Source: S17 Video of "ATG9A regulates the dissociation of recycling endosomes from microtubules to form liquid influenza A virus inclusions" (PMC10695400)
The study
The authors infect human lung epithelial A549 cells with influenza A virus (PR8 strain) and study viral inclusions, cytoplasmic sites where viral ribonucleoproteins (vRNPs) gather. They ask how the host protein ATG9A, depleted with siRNA, and the cytoskeleton affect them.

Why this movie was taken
It is the control-siRNA, drug-treated condition of a live-imaging set; companion movies show ATG9A depletion and solvent (DMSO) alone. A549 cells received non-targeting siRNA for 48 h, then PR8 virus carrying PA-mNeonGreen (PA is a polymerase subunit of vRNPs), shown in magenta. Sir-Tubulin dye, shown in green, labels microtubules. At 8 h postinfection, 10 µg/mL nocodazole, a drug that disassembles microtubules, was added for 2 h; filming was at 10 h. Spinning disk confocal, single panel; the box marks a region with PA-mNeonGreen signal. The printed clock runs from 00:00 to 01:59 (about 2 min) over 120 frames, about 1 s per frame by the clock, although the caption says 2 s/frame. Scale bar 10 µm.

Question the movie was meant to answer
What are the shape, size, position and movement of PA-mNeonGreen structures in an infected control cell after nocodazole?

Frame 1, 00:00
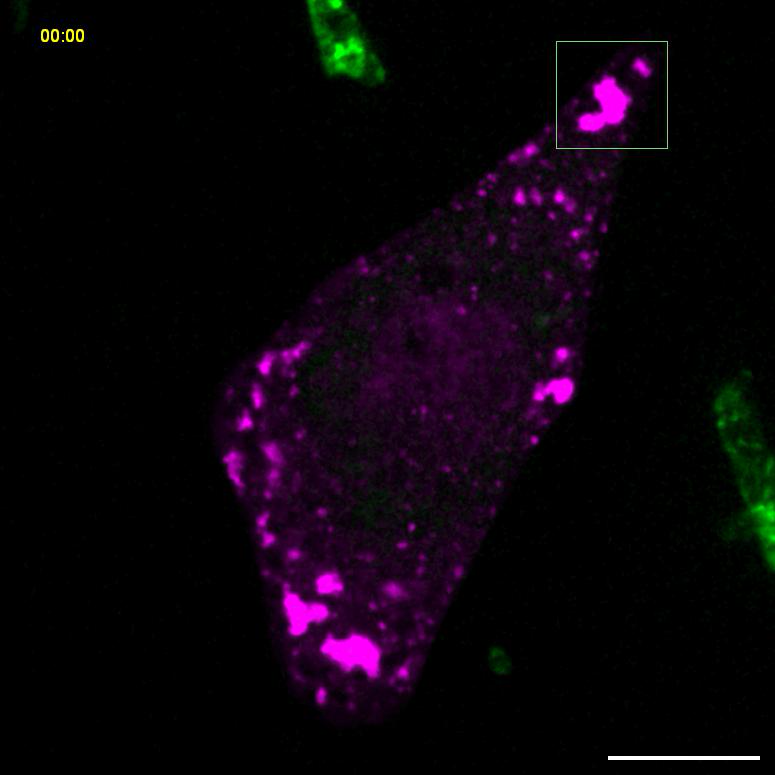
This A549 cell is late in influenza infection, when viral genome segments copied in the nucleus have been exported as vRNPs, complexes of RNA, nucleoprotein and polymerase. PA-mNeonGreen reports the polymerase and, in the cytoplasm, mostly vRNPs. From other work, vRNPs and Rab11-bearing membranes gather into liquid-like inclusions near ER exit sites, where the eight segments are thought to meet before budding; nocodazole leaves these inclusions fewer, close to the plasma membrane and with far less fusion and fission (PMC6456594). Here nocodazole should have removed microtubule transport while ATG9A is still present, so the movie tests how inclusions behave without tracks.

The cell shows no SiR-Tubulin network, only haze and one short streak of about 3 µm ending in a bright spot beside the nucleus, perhaps a drug-resistant remnant at the centrosome. Neighbouring cells keep strong signal, so uneven dye uptake or drug response could contribute. PA is only faint and diffuse over the probable nucleus, while its brightest pools lie at the cell's two tapered ends and along its margins, as the earlier work predicts. Several are irregular, lobed masses 2 to 4 µm across, alongside many submicron puncta. The lobes suggest smaller inclusions that met without rounding up, perhaps held by membranes or actin, though saturated signal may merge close neighbours. Whether these masses move or fuse cannot be judged from one frame.

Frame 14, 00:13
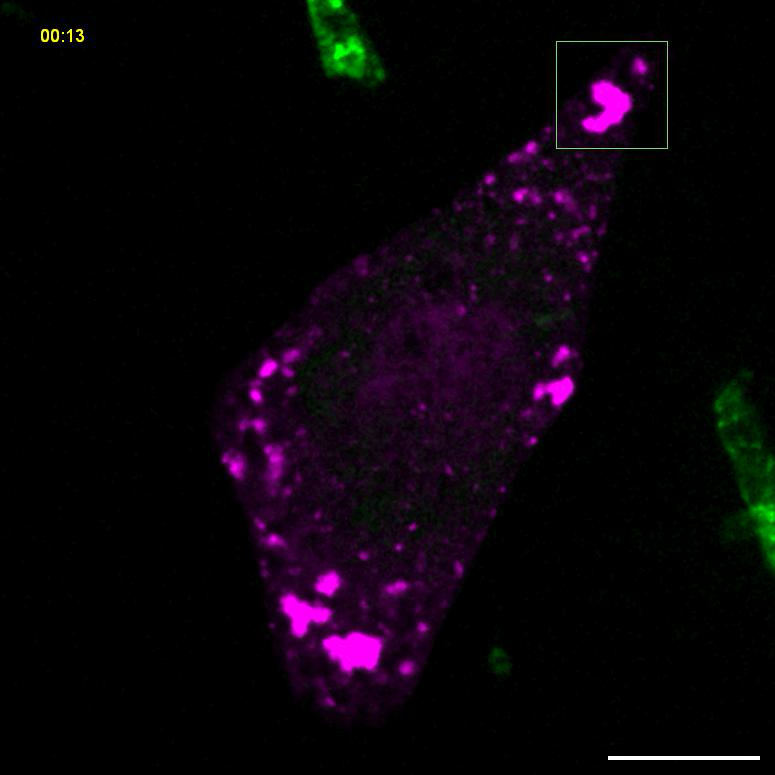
The large inclusions stay in place but keep changing shape. Over these 13 s each big PA-mNeonGreen mass at the two tapered ends shifts by a few tenths of a micrometre at most, far less than its own width, while its outline changes within seconds. The boxed mass becomes a smoother hook, and the largest mass at the opposite end loses a corner lobe and becomes more compact. The branched mass beside it nearly divides: around 00:09 a dim seam crosses the base of its side arm, which then hangs on by a narrow neck until about 00:12 and thickens again. This argues against rigid aggregates, but none rounds into a sphere as a free droplet would. Probably they are deformable clusters of vRNPs and Rab11 membranes, and the arm may be a smaller inclusion stuck to a larger one. Jostling by ER or residual actin could deform them, and shifts in focal depth could add to the outline changes.

Smaller inclusions rearrange more: on the margin beside the nucleus, an elongated streak resolves into separate puncta, and neighbours shift locally. I see no sustained long-range run or lasting fusion between large masses, although fast small puncta cannot be tracked reliably. SiR-Tubulin still shows no network, only the short streak beside the nucleus.

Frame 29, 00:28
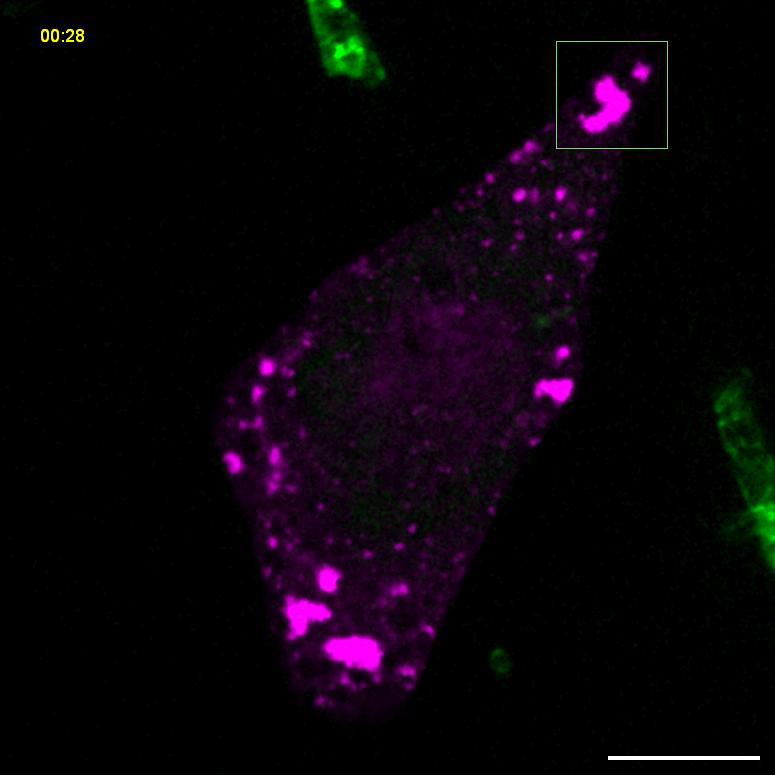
The largest inclusion sheds a small piece, so vRNP-rich material can still divide in this cell even though the large masses stay apart. From 00:14 a short projection on its underside stretches thin, and at about 00:18 its end pinches off as a separate PA-mNeonGreen punctum under a micrometre wide. That punctum stays just below the mass to 00:28, changing shape without leaving. A link outside the focal plane could persist, but the projection thinning before the punctum appears favours true fission. In other work, nocodazole made such events rarer without stopping inclusions forming (PMC6456594).

After shedding it, the mass has a smoother, elongated outline, whereas the branched mass beside it briefly compacts and then branches again. The gap of about a micrometre between them persists, as does the gap between the boxed hook and its small satellite. Failure to round up suggests that membranes or cortical actin probably constrain the masses.

Along the margin beside the nucleus, an elongated body separates into puncta by 00:28. Nearer the large masses, a short streak appears as separate puncta around 00:20 before fading, by dispersal or by leaving the focal plane. These excursions span only a micrometre or two.

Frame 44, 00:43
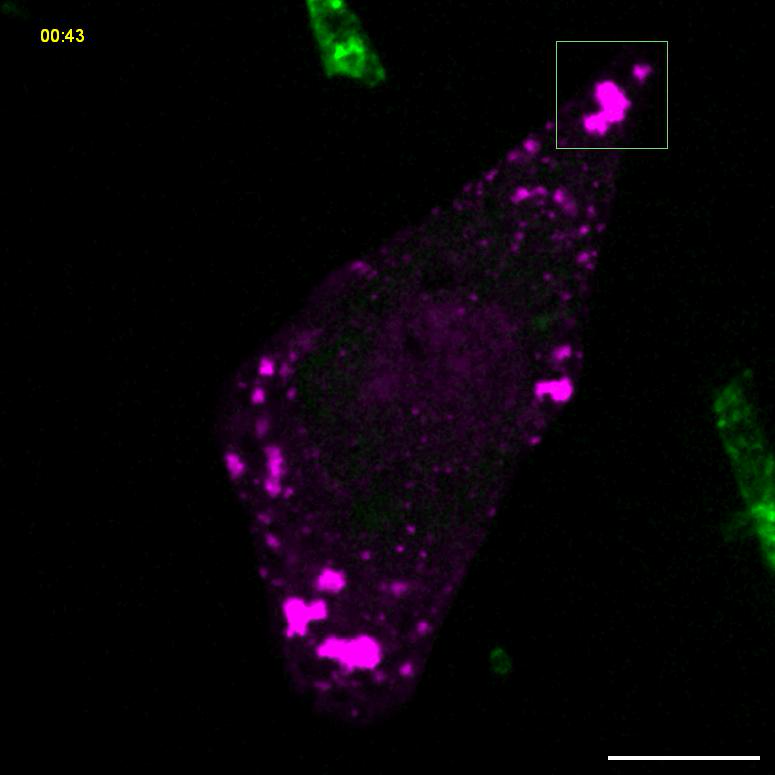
The small piece shed by the largest inclusion comes back to it. The punctum below the mass stays separate until about 00:33, joins its underside through a narrow bridge at 00:35, and over the next few seconds shortens into the body, so that by about 00:41 no separate punctum remains there. Fission followed by apparent re-fusion shows that the material can both divide and rejoin over submicron distances, although a link out of focus may have kept the two together throughout.

The large masses do not meet. The rounded inclusion beside the branched mass stretches toward it around 00:30 to 00:33, narrowing their gap to roughly half a micrometre, then draws back into a separate body. The largest mass extends a tapered arm on one side by 00:43, while the boxed hook shortens into a compact, two-lobed body. If surface tension dominated, the shapes should become steadily rounder. Instead they fluctuate, so ER movement or actin may be pulling on soft vRNP-membrane clusters, although focal drift could contribute.

Among small inclusions, puncta beside the nucleus line up again into an elongated body by 00:43, reversing their earlier separation, and puncta below the boxed tip form a short arc. These could be tethered neighbours or true joining, which this resolution cannot distinguish. Long-range delivery is still not evident.

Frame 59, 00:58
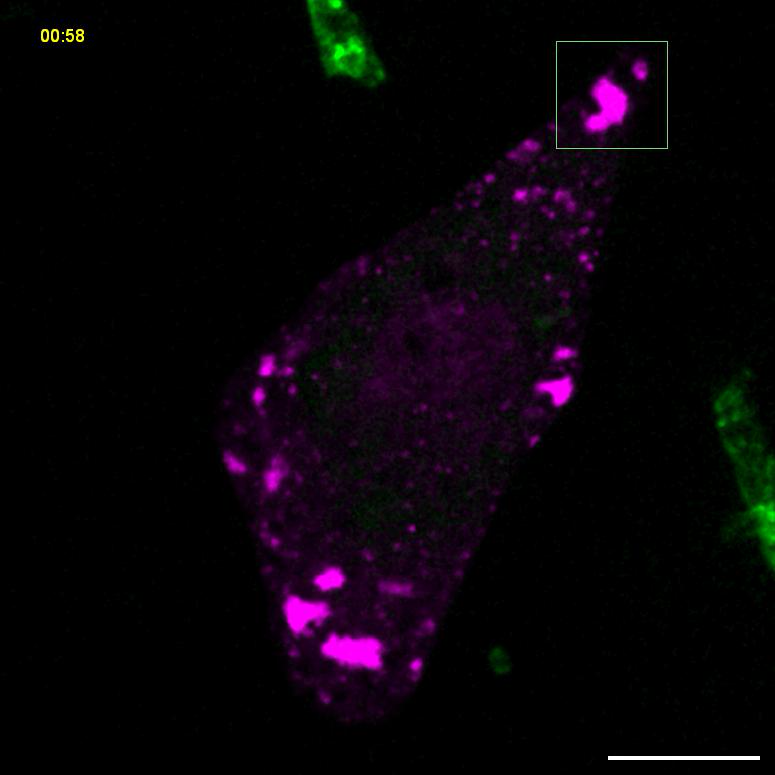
The large inclusions keep their number and places but go on changing shape, so this vRNP-rich material is held in place without being frozen. At the tapered end with several masses, the side arm of the branched PA-mNeonGreen mass is again marked off by a dim seam at about 00:50, then the space between its arms fills in to a rough triangle. The seam's return suggests that the arm is a distinct body stuck to the rest, not fully blended with it. The largest mass puts out short points around 00:50, then loses them and the arm seen at 00:43 and becomes blocky. The boxed mass returns from two lobes to a smoother crescent. Blocky and pointed outlines again argue against surface tension acting alone; membranes or actin probably shape these bodies. The gaps between the large masses persist.

Small inclusions remain less stable. The elongated body beside the nucleus breaks up from about 00:50 and leaves a shorter, irregular cluster, so its earlier alignment was probably transient tethering rather than lasting fusion, although movement through focus could also shorten it. The arc below the boxed tip again resolves into puncta, and a faint body near the large masses stretches into a streak without travelling away.

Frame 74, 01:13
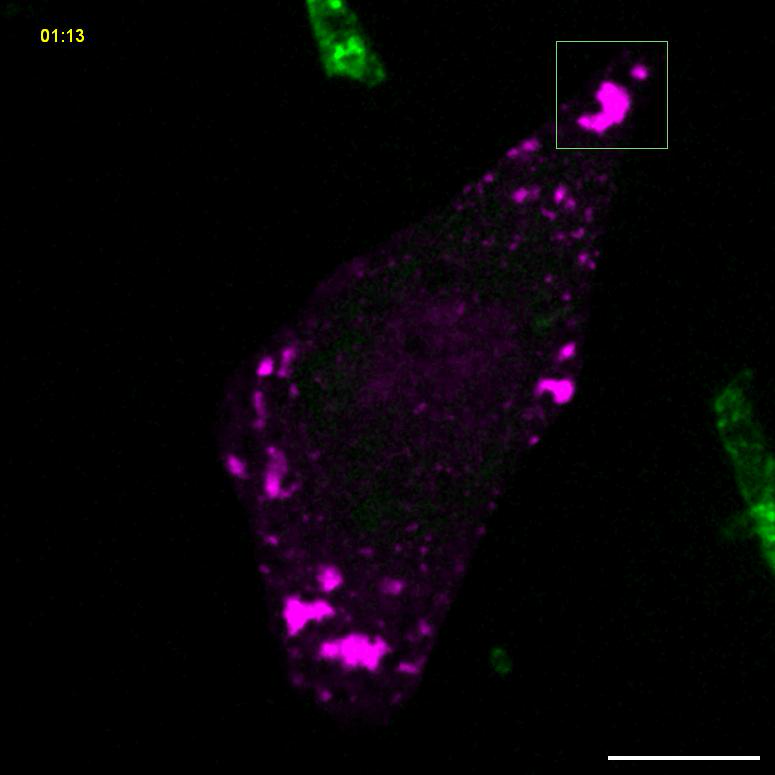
The vRNP-rich inclusions keep cycling through shapes at fixed sites, and none of the large ones fuses or leaves. The branched PA-mNeonGreen mass, a filled triangle at 00:58, pushes out a blunt arm again, which around 01:11 looks like a knob on a narrow base. Its large neighbour stays blocky until about 01:10, then becomes longer and ragged-edged within roughly 3 s. The boxed crescent draws its lower end into a tail while its satellite stays separate. Surface tension alone would not make compact bodies ragged again, so they are probably soft clusters pulled by actin or moving membranes, with focal shifts as a possible contributor.

Small inclusions change just as reversibly. Beside the nucleus, the shortened body lengthens again, and a nearby punctum on the same margin stretches into a short chain by about 01:10. The faint streak near the large masses instead contracts to a compact spot close to where it began. Vesicles or vRNP clusters probably stay loosely tethered and meet mainly near neighbours; whether this reflects missing microtubule transport cannot be told from this cell alone.

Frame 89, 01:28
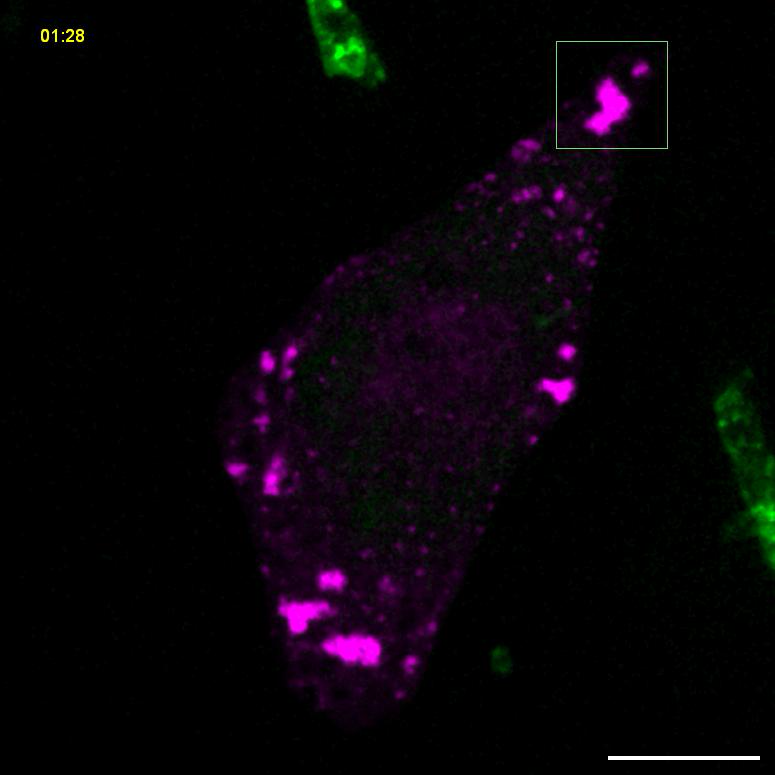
The large inclusions again swing back toward compact shapes without merging, which supports reversible deformation over steady relaxation. The ragged PA-mNeonGreen mass smooths into a shorter body by about 01:20 and keeps that form, and the boxed crescent pulls in its tail while its satellite stays separate. Yet the branched mass beside the first fills in around 01:18 and then re-extends its arm, and the rounded inclusion next to it flattens. Neighbours changing differently make a uniform focus shift an unlikely sole cause; local pulling by actin or membranes probably contributes.

The small inclusions loosen just as quickly. The streak along the margin splits into puncta by 01:16, and the body beside the nucleus briefly opens into a curved cluster around a dim centre near 01:23 to 01:26, perhaps vRNP-bearing vesicles grouped around another membrane. The compact spot near the large masses fades in place, by dispersal or loss of focus. No long-range delivery is evident.

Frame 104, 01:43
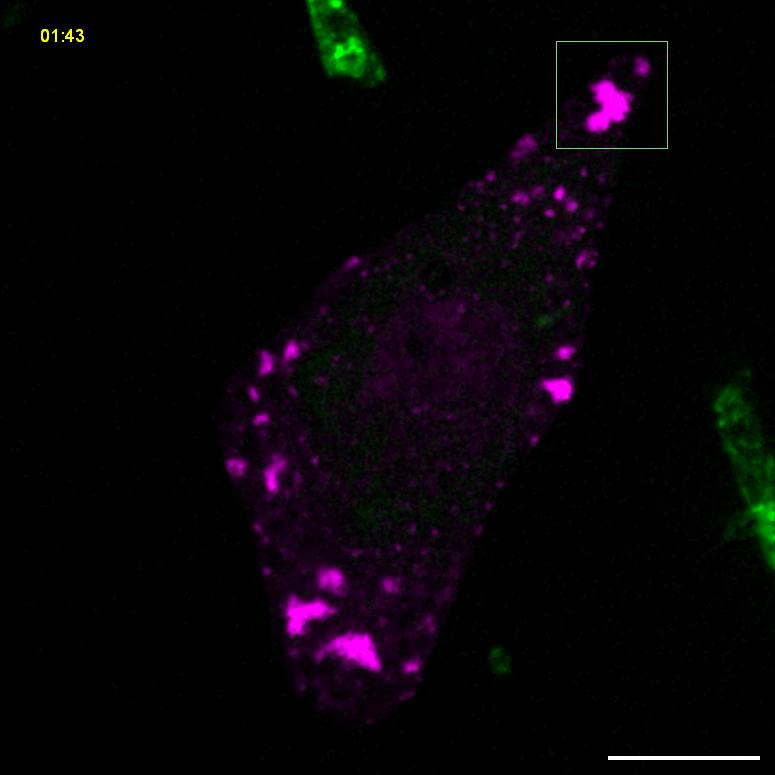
The large inclusions remain in place but soft, and their shape changes come in bursts rather than as steady relaxation. The largest PA-mNeonGreen mass frays at one end and shows dim internal seams around 01:35 to 01:37, is blockier again by 01:40, then within about 3 s becomes a wedge with a thin tail on the side nearer the branched mass; a gap remains. The branched mass's arm is again cut off by a dim seam at 01:36 to 01:37 and refills within a few seconds. Over the same interval the boxed crescent turns knobbly, while the three-pointed inclusion on the margin beside the nucleus becomes more compact. Seams inside the masses suggest loosely joined smaller bodies, and the unsynchronised changes fit local pulling by membranes or actin, although tilt or focus could still contribute.

The curved cluster on the opposite margin closes into a streak by 01:40 and then bends again, so its open centre was transient. The faint spot near the large masses spreads, then condenses again almost where it was, so its earlier fading was probably temporary loosening or defocus, not loss of material. The short SiR-Tubulin streak beside the nucleus and its bright spot stay unchanged, as expected of a stable remnant, and no network supports long-range transport.

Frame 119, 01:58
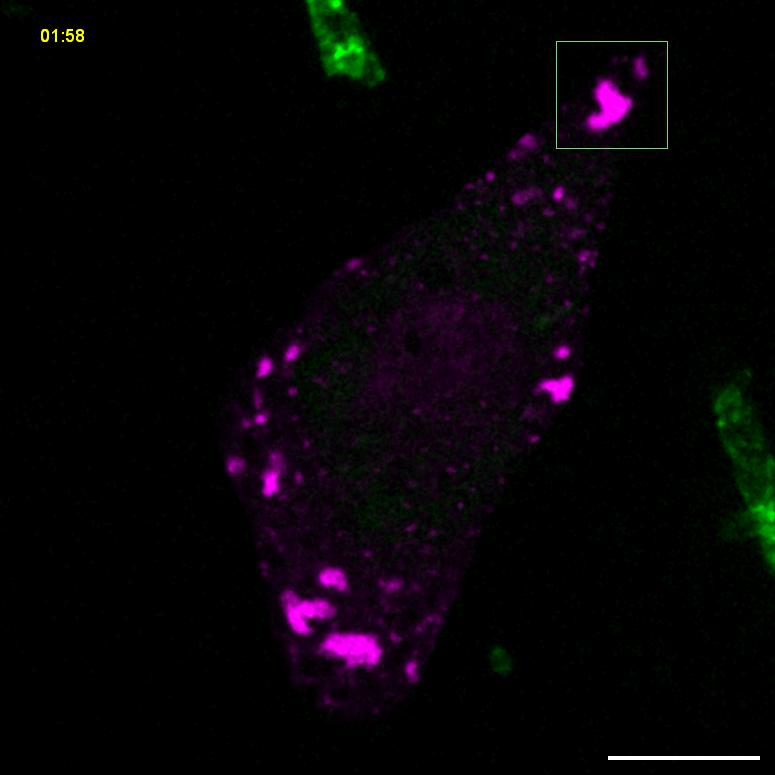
The vRNP-rich inclusions end this interval as they began, soft, irregular and held at the same sites, with neither dispersal nor fusion of the large ones. The largest PA-mNeonGreen mass keeps a frayed extension where its thin tail was until about 01:51, and from 01:52 is a blocky, elongated body. The branched mass's arm is marked off by dim seams around 01:45 and again at 01:50 to 01:51, almost pinching off, but it thickens by 01:53 and a second arm rises by 01:57. The boxed mass smooths back into a crescent beside its separate satellite. Repeated near-splitting at the same base, always followed by recovery, suggests a smaller inclusion attached to a larger one without blending into it. Bleaching has lowered the PA signal by about a third since the start, so the masses are less saturated and now show uneven interiors. That fits clusters of vRNPs and membranes better than one uniform droplet, though noise contributes.

The small curved cluster on the margin beside the nucleus separates into a bright part and a dimmer one, and the faint spot near the large masses brightens and then spreads and dims again, by loosening or defocus. The SiR-Tubulin streak and spot persist, without any network. Long-range delivery is still not evident, but linking this confinement to nocodazole requires comparison with the DMSO companion movie.

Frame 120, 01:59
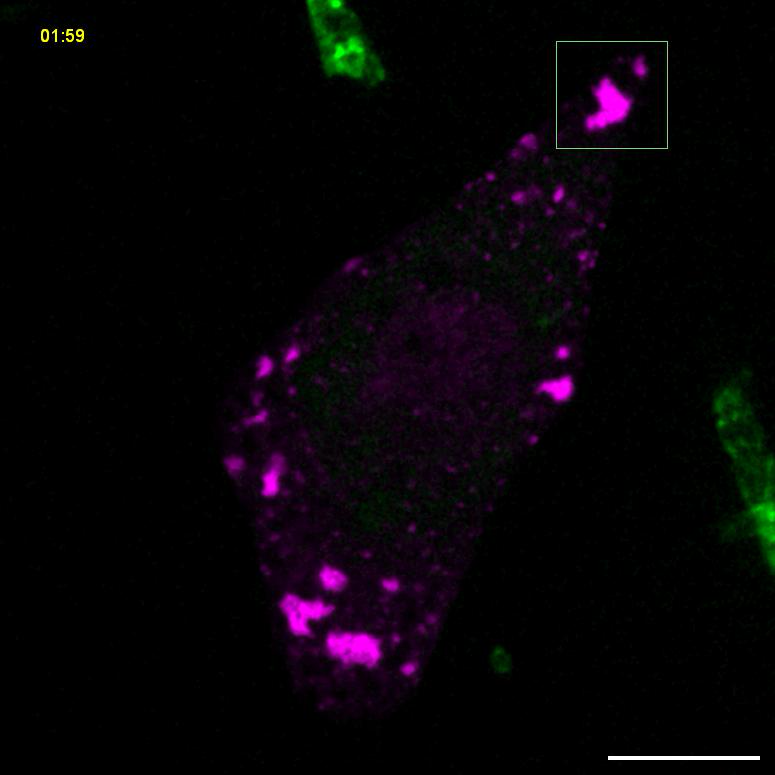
The large vRNP-rich inclusions do not visibly change place over this last second: the boxed crescent stays apart from its satellite, and the branched and largest PA-mNeonGreen masses keep the gap between them. Slight differences in their outlines are no larger than frame-to-frame flicker, so they say nothing new about fusion or relaxation.

The faint spot near the large masses is compact and brighter again in almost the same place, so its dimming at 01:58 was probably brief loosening or defocus rather than loss of vRNPs. On the margin beside the nucleus, two neighbouring puncta now appear as one short streak, which one frame cannot distinguish from transient alignment.

Over the whole movie, this control cell keeps much of its PA signal in large, irregular, deformable inclusions at its margins and tapered ends, with only local movement. The size and marginal position fit microtubule loss, but two minutes of staying local does not prove it: inclusions that can be followed in the DMSO companion also shift by only about a tenth of a micrometre in 10 s.

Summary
Late in influenza infection, vRNPs leave the nucleus and, from other work, gather with Rab11 membranes into liquid-like inclusions; nocodazole leaves these fewer, nearer the plasma membrane and less prone to fuse or divide (PMC6456594). In this control cell SiR-Tubulin shows no network after nocodazole, only one short streak beside the nucleus that persists throughout. PA-mNeonGreen sits in several irregular masses at the tapered ends and margins, with many submicron puncta. Through the two minutes the large masses stay at their sites, the four biggest shifting by less than 0.4 µm, but they keep deforming. The largest is elongated at 00:20, extends an arm by 00:43, turns blocky by 00:58, ragged by 01:13, wedge-shaped at 01:43 and blocky again by 01:52. It also sheds a small punctum at 00:18 that rejoins it around 00:35. The branched mass nearly loses its arm several times (00:09, 00:50, 01:37, 01:50) and recovers each time. Small puncta align, separate and fade over a micrometre or two. No two large masses fuse. The inclusions therefore behave as cohesive but soft material, probably loosely joined vRNP and membrane clusters moved locally by ER or actin.

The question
After nocodazole, this control cell's PA-mNeonGreen structures include irregular, lobed or blocky masses, mostly 2 to 4 µm across, and many submicron puncta. The largest masses lie at the two tapered ends, with another on the margin beside the nucleus, and they persist from 00:00 to 01:59. Their outlines change within seconds (compare 00:28, 01:13 and 01:43), but they move by much less than their own width. Small puncta rearrange locally, without an evident sustained run. The movie answers this clearly for the large inclusions in this cell and partly for fast puncta, which cannot be tracked reliably.

In the DMSO companion, a cell with a full microtubule network holds many more, smaller and more scattered inclusions, the largest about 2 µm² against about 7 µm² here at the same display level, and the boxed one becomes round at times. Size, shape and position therefore differ as expected for nocodazole. Displacement does not: inclusions large enough to follow shift by about 0.1 µm in 10 s in both cells. The ATG9A-depleted nocodazole companion also has large, ragged masses at its margins and tapered end. With one cell per condition, none of this measures the effect of nocodazole or ATG9A.

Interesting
A small piece leaves the largest mass at 00:18, waits about half a micrometre away and rejoins at 00:35. Division and rejoining may continue without a microtubule network, but only over short distances. Confidence is moderate, because an out-of-focus bridge could have remained; fast z-stacks, and counts of such events with and without nocodazole, would test it.

The branched mass's arm is cut off by a dim seam at the same base again and again but never leaves, and large masses stay about a micrometre apart. Membranes might hold inclusions together without letting them blend. Confidence is moderate, because saturation hides seams early on; photobleaching across the seam and correlative electron microscopy would test it.

Neighbouring inclusions deform reversibly and out of step: around 01:18 the branched mass fills in and re-extends while its large neighbour stays compact. Local forces could be pulling on them. I am fairly sure of the shape changes but unsure of the cause. Latrunculin did not alter fusion or fission of inclusions in earlier work (PMC6456594), so actin is not the obvious motor; an ER marker with latrunculin and fast z-stacks would separate ER, actin and focus effects.

The small cluster beside the nucleus briefly curves around a dim centre near 01:23 to 01:26. vRNP-bearing vesicles might gather around another organelle. Confidence is low at this resolution; super-resolution imaging with Rab11, ER and endosome markers could show what fills the centre.

